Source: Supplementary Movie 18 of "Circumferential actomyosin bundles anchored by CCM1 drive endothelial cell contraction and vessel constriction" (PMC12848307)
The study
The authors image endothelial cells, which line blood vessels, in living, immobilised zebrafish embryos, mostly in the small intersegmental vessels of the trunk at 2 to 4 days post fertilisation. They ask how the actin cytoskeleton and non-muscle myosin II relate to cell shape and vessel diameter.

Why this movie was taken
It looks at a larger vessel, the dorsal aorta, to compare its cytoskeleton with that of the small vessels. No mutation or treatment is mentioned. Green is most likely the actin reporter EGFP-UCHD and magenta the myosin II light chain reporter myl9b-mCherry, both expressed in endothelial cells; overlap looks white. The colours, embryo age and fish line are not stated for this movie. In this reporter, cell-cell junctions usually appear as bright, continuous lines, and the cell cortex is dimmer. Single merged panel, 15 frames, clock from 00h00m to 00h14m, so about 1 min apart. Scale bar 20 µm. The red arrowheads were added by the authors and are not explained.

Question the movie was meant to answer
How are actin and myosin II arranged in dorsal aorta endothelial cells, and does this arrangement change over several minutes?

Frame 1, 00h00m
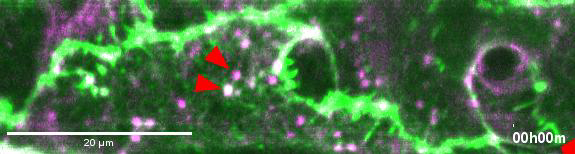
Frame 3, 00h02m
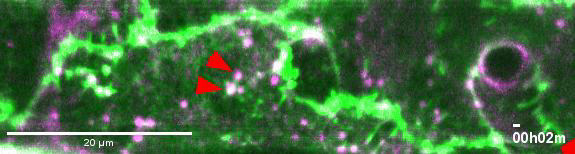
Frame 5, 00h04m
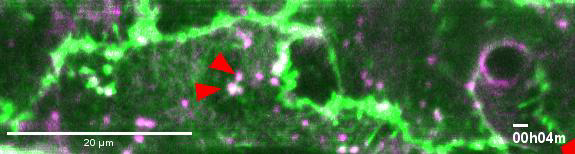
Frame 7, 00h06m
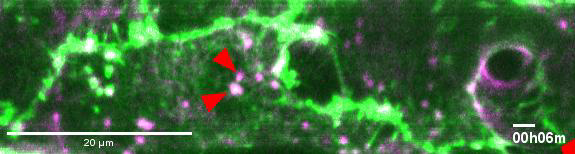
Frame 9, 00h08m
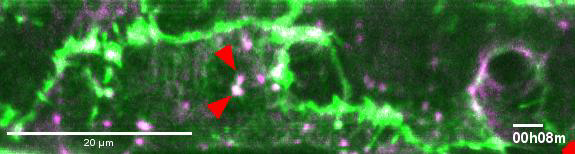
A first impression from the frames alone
The arrowed clusters may be brought together partly by a wider cortical or junctional displacement, not only by mutual pulling. Seen: the arrowed spots are not the only structures moving. By eye, the upper arrowed spot, the myosin streak under the upper junction, the two spots beside the toothed edge and the upper junction itself all shift toward the lower side of the cell, by roughly 0.4 to 1.5 µm, while the lower junction hardly moves. The lower arrowed cluster moves little in that direction but shifts about 1 µm along the cell toward the toothed edge. The pair therefore closes inside a patch of surface that is itself deforming. Inference: a cortical flow or the sagging junction could carry actin-poor spots toward a better anchored, actin-rich cluster, so convergence alone does not show that each cluster pulls on the other. Tilt or slow rotation of the embryo is an alternative, because the second rounded profile also drifts.

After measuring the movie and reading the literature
Shared drift explains little of cluster merging
In one zebrafish aorta recording, two actin-myosin clusters merge while the whole view drifts and bends; the shared movement accounts for none to about a third of the closing, and a second, unmarked pair closes in the same recording.

What cannot be tested comes first: there is no raw z-stack, fixed landmark or myosin perturbation, so the cause of movement is open. Everything below comes from one cell region in one movie.

The first reader saw that structures around two fusing actin-myosin clusters also move, and suggested that a wider flow carries the actin-poor upper spot to an anchored, actin-rich lower cluster. The surrounding movement is real, but most of it belongs to the whole view. By frame 9 the picture has shifted about 0.5 µm right and 0.3 µm down in both channels; seven distant spots share it. The lower junction, said to be nearly still, drops 0.76-0.86 µm below the toothed edge. Ends and centre of the junctions move differently, so tilt, rotation or true vessel deformation contributes.

How much of the closing does shared movement explain? The gap falls from 1.82 to 1.04 µm by frame 11. A smooth field from eight other spots predicts 1.85 µm, and none of 163 spot subsets predicts the observed closing. Dense optical flow, however, predicts 1.54 or 1.71 µm depending on channel, 36% or 14% of the closing. So 'partly' stands as a minor contribution, while transport of the upper spot onto a fixed partner does not: the upper spot follows the drift, and the actin-rich cluster departs from it by about 0.9 µm towards the upper spot. A synthetic test shows that uniform drift alone does not produce false closing.

The evidence has limits. The lower cluster's excess is clear in frames 1-11 by peak fitting, but nearly matched by a control spot when templates are used and in some other frame windows. It also blends with a satellite spot.

The arrowed pair is not unique. An unmarked pair closes from 1.37 to 0.78 µm, again with one spot following drift and the other moving about 0.7 µm; a third pair closes modestly, and two other pairs hardly change. I chose these pairs by eye. My first version called the arrowed pair an exception among neighbours; that was wrong.

The source paper already reports the convergence in this same cell (Supplementary Fig. 8c). Merging, moving actin clusters are known in cultured cells (PMC5708734), and merging myosin aggregates in yeast rings (PMC9618044). What remains is a correction: the movie is unregistered, shared motion explains little of the closing, and who pulls is untested.

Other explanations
1. Wider flow or sagging junction carries the actin-poor spot to an anchored actin-rich cluster (first reader). For: dense flow gives 14-36% of the closing; central upper junction sinks 0.3-0.7 µm beyond mean drift. Against: affine field gives almost none; U rides with drift and the actin-rich L is the one that departs; the streak below the sagging junction lags drift (-0.46 µm). As a main cause about 10%; as a minor contributor it stands.
2. Non-smooth cortical flow below 2 µm. For: L and satellite both shift towards U. Not separable from local contraction here, and included in the 65%.
3. Projection, tilt or merging of peaks. For: one projected plane; L and satellite blend; red and blue means fall about 30%. Against: synthetic fits with uniform drift show no false closing, though depth change was not simulated. About 15%.
4. Chance wandering of crowded spots. For: 85 peaks and 75 close peak pairs in frame 1 (many are texture); L's excess is modest; pairs examined were chosen by eye. About 10%.

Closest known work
PMC12848307 (source, opened in passages): same pair converging; no drift analysis. 
Nearest outside paper, PMC5708734 (opened in passages): cortical actin clusters in cultured NRK cells move along the mesh, myosin II-dependently, and often merge, including a cluster translocating into a larger one. Differs: no myosin II in the clusters, seconds, cultured cells. 
PMC9618044 (opened in passages): myosin aggregates merge hierarchically in yeast ring ghosts. 
PMC5316839 (opened in passages): HeLa asters, Arp2/3-driven. 
PMC6171965 (opened in passages): Xenopus asters and model, lasting minutes. 
PMC6105311, PMC5354522 (abstracts only): aortic circumferential actomyosin; C. elegans myosin foci. 
Left as new: only the partition of this movie's motion into shared drift and local closing.

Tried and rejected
Peak trackers for the third spot, c149, g365, h370, k390 hopped or merged and were dropped; c149 and the 365 group proved to be closing pairs and were refitted. s1, j435 and f338 were used only from frame 4-5. Column centroids of the upper junction were replaced by strip correlation. The crashed residual table was rerun. Frames 13-15 not used: the fit swaps L and satellite. A synthetic control, spot-subset test, dense flow and pair census were added. The peak census is too permissive to count asters.

